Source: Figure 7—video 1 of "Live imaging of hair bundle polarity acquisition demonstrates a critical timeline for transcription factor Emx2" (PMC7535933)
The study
The authors film centrioles in nascent hair cells of cultured embryonic mouse utricles, to learn how hair bundle orientation is set up and how the transcription factor Emx2 affects it. The mother centriole forms the base of the kinocilium; the daughter centriole is its partner.

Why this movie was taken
It is part of a test of microtubules, using nocodazole, which blocks microtubule polymerisation. Atoh1Cre; RosatdT/+; CAG:GFP-Centrin2 explant, E13.5, medial hair cells Md HC12 and Md HC13 (apparently shown one after the other). Left: apical view; GFP-Centrin2 (green) marks centrioles of all cells, tdTomato (magenta) marks hair cell cytoplasm. Right: reconstruction of one cell; yellow sphere mother centriole, red sphere daughter centriole. White arrow: lateral direction. A anterior, M medial. Frames every 10 min; printed clock (h:min) 00:00 to 07:50. Nocodazole (ND, 5 µM) added at about 1.5 h for 1 h, then washed out. Scale bar 3 µm.

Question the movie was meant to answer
Does centriole position or movement within the hair cell depend on microtubules, and do the two centrioles respond alike?

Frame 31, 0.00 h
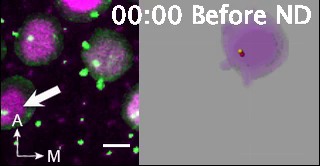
A nascent hair cell in the medial utricle is positioning its centriole pair, an early step in orienting its hair bundle. The mother centriole will serve as the basal body of the kinocilium, which marks the bundle's directional side, with the daughter as its partner. In other work, newborn hair cells first hold their centrioles near the apical centre and then shift them to the periphery; medial cells, which lack Emx2, go laterally. Microtubules nucleated around the centrioles could pull or anchor the pair through cortical motors, probably dynein. Depolymerising them with nocodazole, then washing it out, tests whether position depends on them and whether mother and daughter respond alike.

Before drug, the reconstructed cell already has its pair off-centre, on the lateral side but short of the cell edge. Mother and daughter lie almost touching, the mother slightly more anterior and lateral. What is probably the same cell in the apical view carries a bright GFP-Centrin2 spot displaced laterally, and its tdTomato is weaker than its neighbours', possibly because it began expressing Atoh1 more recently. Neighbouring hair cells with visible centrioles mostly show a similar lateral bias. GFP-Centrin2 spots outside tdTomato-positive cells probably belong to supporting cells. One frame cannot show whether the pair is still migrating.

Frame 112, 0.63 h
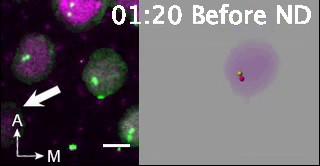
Before any drug, the hair cell holds its centriole pair on the lateral side while the two partners keep changing their arrangement. The mother barely moves relative to the cell body, allowing for a posterior drift shared with neighbouring cells. The daughter is more mobile: nearly touching the mother at first, it swings to her lateral-posterior side by 00:40, lies farthest from her around 01:00, then draws closer again, back on her medial-posterior side, by 01:20. The mother's initial lateral lead was therefore not a fixed order.

A flexible linker between the centrioles could permit this, with microtubule pulling or cortical actin moving the daughter; some apparent separation may reflect the pair tilting in depth. A neighbouring hair cell's GFP-Centrin2 spot also resolves into two while staying lateral. With little net migration, this is the baseline for nocodazole: is position lost, and does the daughter's mobility stop? Fading tdTomato and disappearing supporting-cell centrioles probably reflect a focal shift, plus some bleaching.

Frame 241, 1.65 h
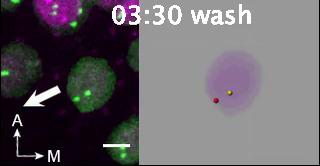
Nocodazole makes the hair cell lose its lateral hold on the centrioles, the daughter falling back farther than the mother, and washout lets it recover. Just after drug addition, at 01:40, the pair is still lateral, with the daughter outermost. By 02:00 she has swung past the mother to her medial-anterior side, and from 02:10 to 02:30 the two sit close together near the apical centre. Between 01:40 and 02:20 the daughter retreats about 1.5 µm along the lateral axis and the mother about 0.7 µm, so lateral position probably needs continuous microtubule pulling or anchoring, more so for the daughter. Actin flow or cytoplasmic elasticity could do the recentring.

After washout the pair moves off-centre again by 02:40, mother first: she is the more lateral partner until 03:00. The daughter overtakes her by 03:10 and is at the lateral edge by 03:20, and by 03:30 the mother has slipped back inward, leaving their widest separation so far, about 1.3 µm. Microtubules regrow within minutes in other cells, so regrowth could return the pair first and engage the daughter more strongly afterwards. Microtubules are unlabelled, and the lateral neighbour keeps its pair roughly 1 µm lateral of centre through the drug, so not every cell recentres.

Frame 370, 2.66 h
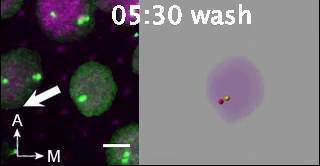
The hair cell is restoring its lateral centriole position after washout, and the daughter leads while the mother follows. Through 03:50 the daughter stays at the lateral edge with the mother nearer the centre. By 04:00 the mother has moved outward about half a micrometre in a single 10-minute step, halving the gap. Regrown microtubules could have engaged the cortex and pulled her, or a linker to the daughter could have drawn her along; these frames do not separate the two.

The recovered hold is not rigid. The gap reopens to about 1 µm at 04:20, and after 04:30 the pair slips slightly back toward the centre but stays lateral, while the daughter swings to the mother's posterior side by 05:10 and returns laterally by 05:30. That shared slip, with the partners still separating and closing, looks like a loosely coupled pair, and the recovery supports a reversible need for microtubules.

The lateral neighbour is partly out of view, so its own lateral spots cannot be followed throughout. The GFP-Centrin2 cluster that brightens again at its medial edge probably belongs to an adjoining supporting cell returning to focus.

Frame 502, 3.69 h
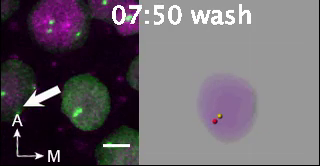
The hair cell now keeps its centriole pair on the lateral-posterior side, still off-centre more than five hours after washout. At 05:40 the mother comes out alongside the daughter until the two nearly overlap. At 06:00 she swings posteriorly and is back by 06:20, while the daughter, having also moved posteriorly, stays there. Otherwise the pair mostly keeps its place relative to the cell, since the later posterior drift is shared with neighbouring cells. The daughter remains the outer partner throughout, whereas before drug she moved around the mother. Their spacing opens to about 1.2 µm at 07:10 and has closed to about 0.5 µm by 07:30, so a flexible linker or competing pulls remain plausible.

Regrown microtubules probably hold the pair, perhaps with the daughter more strongly engaged at the lateral cortex and the mother tethered behind, but a lead in one cell cannot establish that. Sustained recovery strengthens the case for reversible microtubule dependence, though microtubules are unlabelled and this movie includes no untreated cell.

The tdTomato-rich anterior neighbour shows two resolved GFP-Centrin2 spots slightly lateral of centre; the spot at its medial edge probably belongs to a supporting cell.

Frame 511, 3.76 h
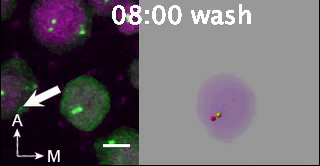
The hair cell still holds its centriole pair lateral-posterior at 08:00, about five and a half hours after washout, and the pair makes only a small turn within that position. The daughter shifts roughly 0.3 µm, mainly anteriorly, while the mother moves about half as far. Their spacing hardly changes, and the GFP-Centrin2 rod in the apical view turns the same way, bringing the pair's axis closer to the lateral direction. The daughter remains the outer partner.

This fits a daughter pulled or tethered toward the lateral cortex, probably by regrown microtubules, with the mother loosely coupled behind. A single 10-minute step this small could equally be a random swing, as seen before drug.

The extra GFP-Centrin2 spots at the medial edges of the anterior and lateral neighbours, and the brighter one in the posterior-medial cell, probably came into focus rather than moved.

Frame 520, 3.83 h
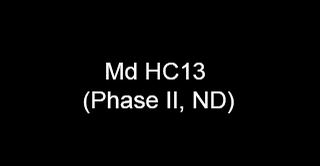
The first hair cell, named Md HC12 on the opening title, shows nothing further: its centriole pair is still lateral-posterior at 08:00, daughter outermost, when its sequence ends. The movie now introduces a second medial cell, Md HC13, also in the nocodazole test. No cell is visible yet, so this is a change of subject rather than a response.

Both cells are labelled Phase II. In this study's untreated medial cells (Md HC1 and Md HC2) that label replaces Phase I, in which the daughter moves sporadically around the mother, once she has moved to the mother's lateral side. Both drug tests therefore start from pairs already being held off-centre.

HC13 is a chance to repeat the test. If microtubules hold the pair, both centrioles should slip toward the apical centre in drug and return laterally after washout. If the daughter depends on them more, she should again retreat farther and end up the outer partner. A different outcome would suggest that the first cell's behaviour was individual, since the stage is the same.

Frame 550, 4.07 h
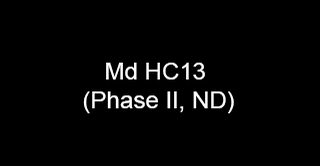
Hair cell Md HC13 is still not in view, since the title card simply stays on, so this interval shows nothing about its centrioles or their response to nocodazole. The elapsed label time is not time in the experiment; this cell's own clock will have to show when drug was present.

The case for microtubule dependence therefore still rests on the first cell, where the pair recentred in drug and became lateral again after washout. When HC13 appears, its pre-drug frames matter most: they will show whether its pair is already lateral and how much each centriole wanders, which is the baseline any drug-induced shift must exceed.

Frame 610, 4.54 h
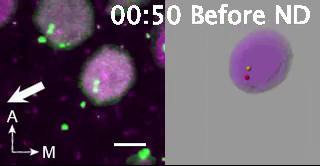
Hair cell Md HC13, still without drug, already holds its centriole pair off-centre on the lateral-posterior side, with the daughter nearer the cell edge. That is the arrangement expected of a Phase II cell, whose daughter has already moved laterally.

The pair pivots back and forth rather than migrating. At 00:10 the mother-daughter axis lies almost along the lateral direction. By 00:30 the daughter has swung about 40° posteriorly, at 00:40 she swings partly back, and by 00:50 she is posterior again with the axis nearly anterior-posterior. The mother shifts only a few tenths of a micrometre. Their spacing stays near 0.5–0.6 µm, and GFP-Centrin2 resolves into two spots at 00:50.

A flexible linker would let the daughter swing while microtubule forces, probably, keep the pair lateral; actin could also turn it. As in the first cell, reorientation alone will not count as a nocodazole effect. The telling response would be both centrioles retreating toward the apical centre.

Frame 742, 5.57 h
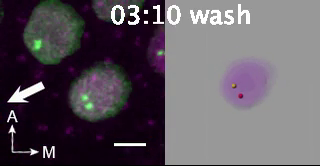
Hair cell HC13 repeats the nocodazole response: it loses the lateral hold on its centrioles in drug and starts regaining it after washout, so microtubule dependence no longer rests on one cell. At 01:20 the pair is lateral-posterior with the daughter outermost. By 01:40 in drug she lies on the mother's medial side, and by 02:00 near the apical centre. She moves about 1.3 µm relative to the cell; the mother shifts about half a micrometre and stays slightly lateral, hardly beyond her brief inward dip at 01:30 before drug. Probably the daughter's position depends more on microtubules, with the mother partly anchored otherwise, perhaps by actin. Identities rest on the authors' tracking of two similar spots, and an exchange at 01:40 would need less movement.

From 01:50 to 02:30 tdTomato also gathers into bright patches near the centrioles, and in the anterior-lateral neighbour; they fade on washout. Microtubule loss probably rearranges the apical cytoplasm too.

After washout the daughter moves posteriorly by 02:50, then laterally by 03:10, and the spacing widens to about 0.8 µm. The mother is still the more lateral partner, as in the first cell soon after washout.

The neighbour's GFP-Centrin2 also nears the centre by 02:10–02:20 and returns lateral-posterior, which argues against a quirk of one cell.

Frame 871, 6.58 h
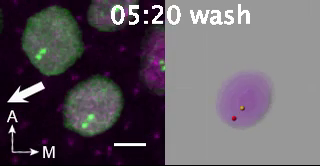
Hair cell HC13 has now restored the arrangement in which the daughter centriole is the outer partner, reproducing the first cell's order after nocodazole, though with a brief reversal. Both centrioles stay off-centre on the lateral-posterior side. The daughter is already nearer the cell edge by 03:20, the mother is briefly the more lateral at 03:50, and from 04:00 the daughter is outermost again. She lies directly posterior to the mother at 04:10 and swings to her lateral side by 04:30.

The mother meanwhile moves inward by roughly 0.6 µm relative to the cell, mostly between 04:10 and 04:40. Their spacing is about 0.5 µm at 04:50, then nearly doubles by 05:20. Probably regrown microtubules hold the daughter nearer the cortex while a flexible linker lets the mother trail; actin could also turn the pair. The mother's late retreat, well after washout, weakens my suggestion that she has a firm separate anchor.

The anterior-lateral neighbour also keeps its pair lateral-posterior; its GFP-Centrin2 spots, widely spaced at 03:30–03:50, draw together by 04:10 and then vary.

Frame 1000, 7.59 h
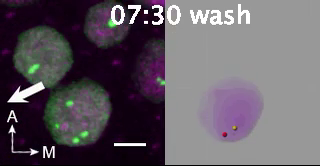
Hair cell HC13 keeps its centriole pair off-centre five hours after washout. The daughter stays outermost but is not fixed on the lateral side: she is directly posterior to the mother at 05:40 and mostly so through 06:50, with a brief lateral swing at 06:30, and turns back laterally from 07:10 to 07:30. The lateral lead I described through 05:20 was therefore one phase of a pivot. The mother ends about half a micrometre nearer the posterior edge, while their spacing fluctuates between about 0.5 and 0.9 µm. This fits regrown microtubules holding the pair, probably engaging the daughter more peripherally, with a flexible linker between the partners.

The tdTomato profile broadens laterally from 06:40, so part of the pair's more posterior placement may reflect cell shape or a deeper region entering view. Extra GFP-Centrin2 spots appearing inside this profile probably belong to overlapping cells, although centrin aggregates remain possible.

The anterior-lateral neighbour also keeps its pair lateral-posterior while the spacing varies.

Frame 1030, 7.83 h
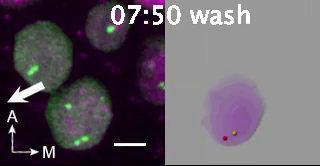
Hair cell HC13 ends with its centriole pair off-centre again, more than five hours after washout, and the daughter still the outer partner. The pair sits farther posterior than before drug: the daughter is lateral-posterior, but the mother lies almost directly posterior of the cell's centre, so eccentricity has recovered better than direction. In this last interval the pair barely migrates. The partners draw together from about 0.8 to 0.55 µm at 07:40, then part to about 0.75 µm by 07:50, with their axis staying roughly along the lateral direction. That quick in-and-out fits a flexible linker working against competing pulls, though tilt in depth could contribute.

Both filmed cells lost their outer position in drug and regained an off-centre one, supporting a reversible need for microtubules. The partners did not respond alike: in both cells the daughter retreated much farther, so she probably depends more on microtubules reaching the cortex.

The extra GFP-Centrin2 spot at the lateral edge disappears by 07:50, as expected if it belonged to an overlapping cell leaving focus. The more anterior one persists and remains unexplained.

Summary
A nascent hair cell sets its bundle's orientation by placing its centriole pair off-centre. Microtubules probably pull or anchor the pair at the lateral side, while a flexible linker may let the partners move separately. Before drug, both cells (both labelled Phase II) held their pairs laterally: HC12's daughter moved around a steadier mother, and HC13's pair pivoted back and forth.

In nocodazole, each daughter went from outermost to the mother's medial side and reached about the apical centre (HC12 by 02:10–02:20, HC13 by 02:00). The mothers retreated less. After washout both pairs moved outward in the same order: the mother was the more lateral partner first (02:40–03:00 or 03:10), then the daughter overtook her (HC12 by 03:10, HC13 by 03:20 with a brief reversal at 03:50).

Both pairs stayed off-centre to the end with the daughter outermost. HC12's remained lateral-posterior; HC13's finished farther posterior than it began.

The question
Largely answered for position. Both cells lost outer centriole placement within about half an hour in drug and regained an off-centre position after washout, so holding the centrioles off-centre probably depends reversibly on microtubules. HC13's anterior-lateral neighbour did the same, but HC12's lateral neighbour showed no clear recentring. In this study's untreated Phase II cells (Md HC1, Md HC2) the daughter was outermost in nearly every frame and never came as close to the centre. Not all movement needs microtubules, because the daughter still swung in drug.

The partners did not respond alike. The daughter retreated about 1.5 µm in HC12 and 1.3 µm in HC13, the mother about 0.7 and 0.5 µm, the latter hardly beyond her pre-drug wandering. Which spot is which rests on the authors' tracking at 10-minute intervals.

Only two cells are reconstructed, microtubules are unlabelled and no vehicle control appears. Neither sequence clearly tests the initial outward migration.

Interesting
1. HC13 regains eccentricity better than direction: its mother is mainly lateral before drug and almost directly posterior at 07:50. Microtubules might supply outward force while a separate polarity cue sets direction. Confidence is low, because the cell's profile changed. Tracking untreated and washed-out cells with a labelled apical membrane and core polarity proteins would test this.

2. In drug, tdTomato gathers into bright patches near HC13's centrioles and in its neighbour (01:50–02:30) and disperses on washout. Microtubule loss may let deeper, tdTomato-rich cytoplasm approach the apex. I am confident of the patches, unsure what they are. Organelle and nuclear labels would identify them.

3. The pair recentres rather than staying put, suggesting an inward force, perhaps from actomyosin or cytoplasmic elasticity; in cultured cells dynein pulling and myosin-driven actin flow both help keep the centrosome central (PMC7348834). I am confident of the recentring and unsure of its source. Combining nocodazole with myosin or actin inhibitors, with live microtubule and actin labels, would distinguish these.

